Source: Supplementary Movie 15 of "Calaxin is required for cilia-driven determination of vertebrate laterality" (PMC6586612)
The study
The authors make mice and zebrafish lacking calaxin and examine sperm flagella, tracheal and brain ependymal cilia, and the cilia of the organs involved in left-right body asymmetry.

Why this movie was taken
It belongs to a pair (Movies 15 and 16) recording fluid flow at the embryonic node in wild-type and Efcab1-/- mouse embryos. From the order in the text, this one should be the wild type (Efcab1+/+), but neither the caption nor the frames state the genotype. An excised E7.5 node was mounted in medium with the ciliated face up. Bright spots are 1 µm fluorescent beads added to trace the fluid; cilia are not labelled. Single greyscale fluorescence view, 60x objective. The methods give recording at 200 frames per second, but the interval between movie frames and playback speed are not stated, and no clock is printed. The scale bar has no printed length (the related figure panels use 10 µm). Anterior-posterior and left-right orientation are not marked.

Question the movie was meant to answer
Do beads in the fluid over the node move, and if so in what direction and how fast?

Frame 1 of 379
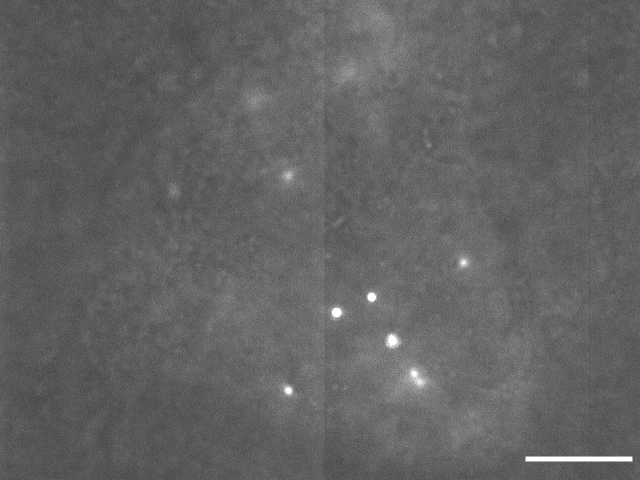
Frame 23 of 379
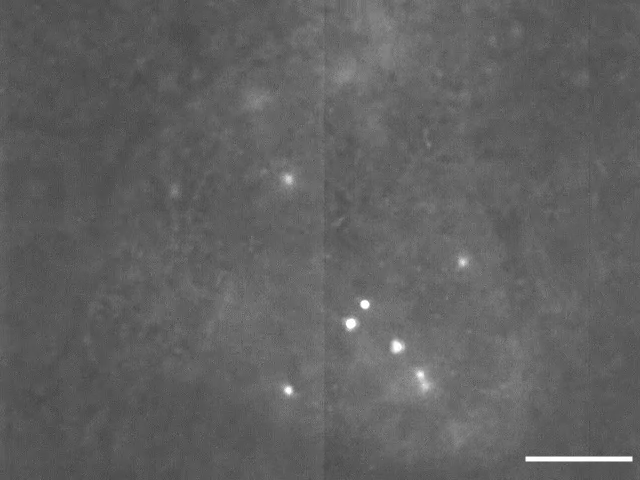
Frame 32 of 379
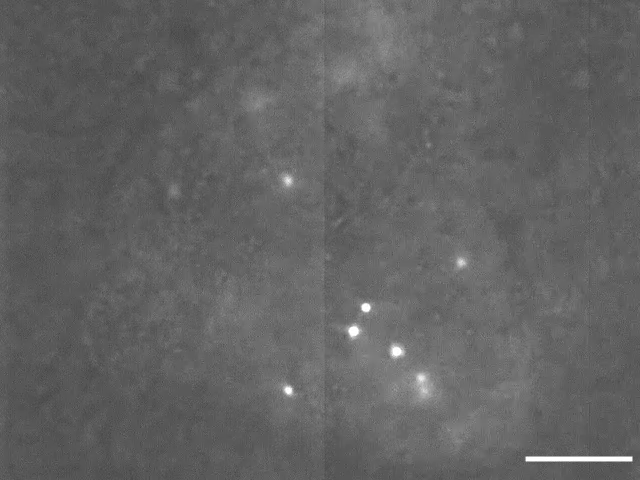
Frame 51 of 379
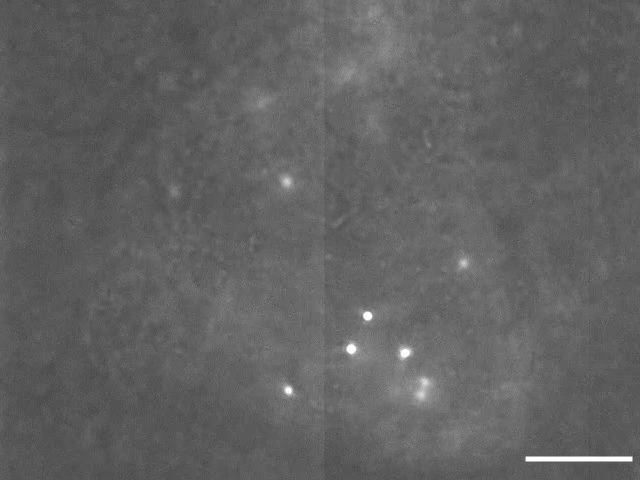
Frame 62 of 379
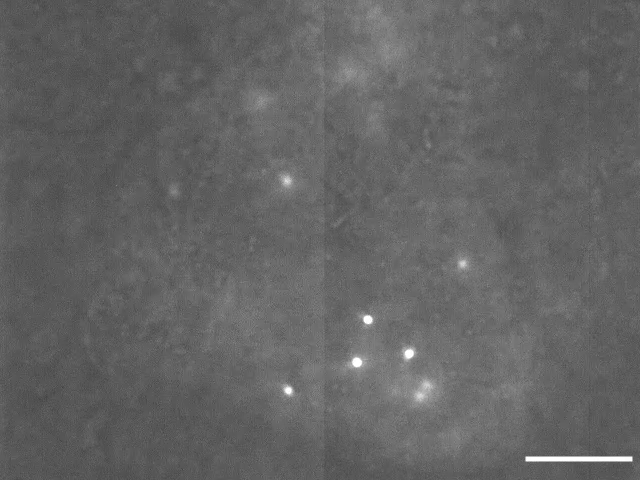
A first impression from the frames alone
The current seems to turn a corner fixed in space: each bead first heads toward the wide end of the node, then bends to run along its rim. The notes treat the group as having one net direction, but the contact sheets show bent paths. The farther neighbour moves almost straight toward the wide end until about frame 141 (roughly 4 µm if the bar is 10 µm, with almost no sideways gain). It then runs nearly at right angles, along the rim and away from the fixed bead, until the end. The leader makes a similar change of heading near frame 65, and the larger bead a milder one near frame 44. The bends come at very different times but at a similar level in the node, so they look like a curved streamline rather than a change in time. Inference: the rim may deflect the stream, or pit cells in the two zones may drive fluid along different axes. The turn is counterclockwise in the image, opposite to the leader's small loops, so it is not simply one cilium's loop enlarged. If real, 'left' and 'posterior' transport could occupy different parts of the pit.

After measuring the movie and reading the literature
Bent bead paths, but no fixed corner shown
In one mouse node, one of the three tracer beads clearly bends its path, but the group does not turn together along the rim, and uneven flow near the cilia is the simplest though unproven reason.

What cannot be tested comes first: no two beads cross the supposed corner at different times, no cilia are visible, and there is only one wild-type flow movie. A fixed corner and its cause are therefore both unproven.

The first reader saw each of three beads head toward the wide end of the node and then turn along its rim. Tracking every frame supports this clearly for one of three. The farther bead runs almost straight toward the wide end until about frame 141, then turns about 73 degrees and keeps that course. The stage was steady and no frames repeat. The bend stands out from a correlated random walk at p=0.002 to 0.037 depending on window and cut-off, modest once six beads are considered. The larger bead's bend is weak (p=0.03-0.13). The leader goes against the claim: after a sideways run it again moves toward the wide end, loops, and ends well beyond the supposed corner; its path fits a persistent wander (p=0.26-0.43).

The rim is not a good cause. The clear turn lies about 90-110 pixels inside the blurred lower edge, roughly 9-10 um if the unlabelled bar is 10 um.

Is it place or time? The bends fall at different times and the beads' simultaneous velocities hardly correlate, so one whole-field disturbance is unlikely. The farther bead later joins the larger bead's old lane, and nearby positions show somewhat more similar headings, so a shared streamline remains possible. But on the second leg the heading difference is 34 degrees both near and far from that lane: the runnable test found no match specific to place.

The simplest reading, inferred rather than shown, is net leftward transport made uneven near individual cilia. I first took a rotating bead doublet as direct evidence of a local vortex; rechecking showed varying spacing, a turn that stalls, and later interference from the leader, so I withdraw it. A height change could also contribute, since the farther bead's halo peaks at its bend.

In Movie 16, the presumed mutant, none of eight mobile beads drifts significantly or bends convincingly, but they travel too little to test this pattern.

The source paper reports leftward flow without discussing bends, yet Fig. 4c plots bent wild-type tracks and position-dependent arrows; I could not register it to this movie. The nearest paper opened, on an artificial node, maps multidirectional flow set by cilium positions with net leftward flow above the tips.

Verdict: one fairly clear bend, one weak, one contrary; the rim explanation is contradicted, the fixed corner untested, and uneven nodal flow already known.

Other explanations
1. Stationary curved streamline (about 25%). For: similar bend levels at about frames 40, 65 and 145; N1 later runs within about 3 px of B's earlier path, frames 225-285; the mild distance trend above. Against: within N1's second leg, heading difference to B is 34 deg both near (<8 px) and far (>20 px) from B's path, so that test found no place-specific match; the leader leaves the supposed path.
2. Deflection by the rim (under 5%). Against: N1 turns about 90-110 px inside the approximate lower edge; the leader continues beyond that level.
3. Bead-bead attraction or crowding (about 5%). For: N1-B gap closes from about 50 to 15 px after the bend. Against: their velocities stay weakly correlated (0.16-0.30).
4. Height change into another flow layer (about 10%). For: N1's halo rises from 15 to 27 by frames 141-160, then falls to 20. Against: saturated cores, uncalibrated.
5. Persistent random wander plus drift (about 5% for N1). Not excluded for L (p 0.26-0.43) or B (0.03-0.13); disfavoured for N1, but only at p 0.002-0.037.
6. Stage drift or splice: excluded.

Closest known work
Nearest: PMC13267319 (opened at passages), an artificial node. Below the tips time-averaged flow is multidirectional, set by cilium positions; above them it is multidirectional with net leftward flow. Same: locally varying direction under net leftward flow. Differs: artificial, sealed, densely mapped. Left as new here: only a possible fixed turn in one real node, untested.
PMC6586612 (source, opened): Fig. 4c plots bent wild-type tracks without analysing a corner.
PMC6124027 (opened at passages): simulated local vortices and position-dependent transport with few cilia; cites work showing leftward transport with unpredictable rotation near cilia.
PMC3866868 (opened at passages): review; mentions weak leftward flow with some local vortical flow in a rescued mutant.
PMC2427182, PMC5992533 (opened at passages): leftward flow; no comparable path analysis in the passages.
PMC2814853 (search abstract only): posterior localisation of nodal cilia.

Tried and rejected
Drift and duplicated frames. Same-place heading tests: only N1-B overlap, after the bend; sampled pairs overlap in time, so they are not independent. Shuffle and correlated-walk nulls at several windows: weakened N1 and B. Doublet rotation as evidence of a vortex, and doublet spacing as a scale check: both withdrawn. Fig. 4c overlay: failed. Tracks after identity swaps (N1 after 345, L after 258, P from the start) were discarded. Movie 16's first tracker picked up static tissue and merged seeds; repeated on 8 separate beads. Six literature searches.

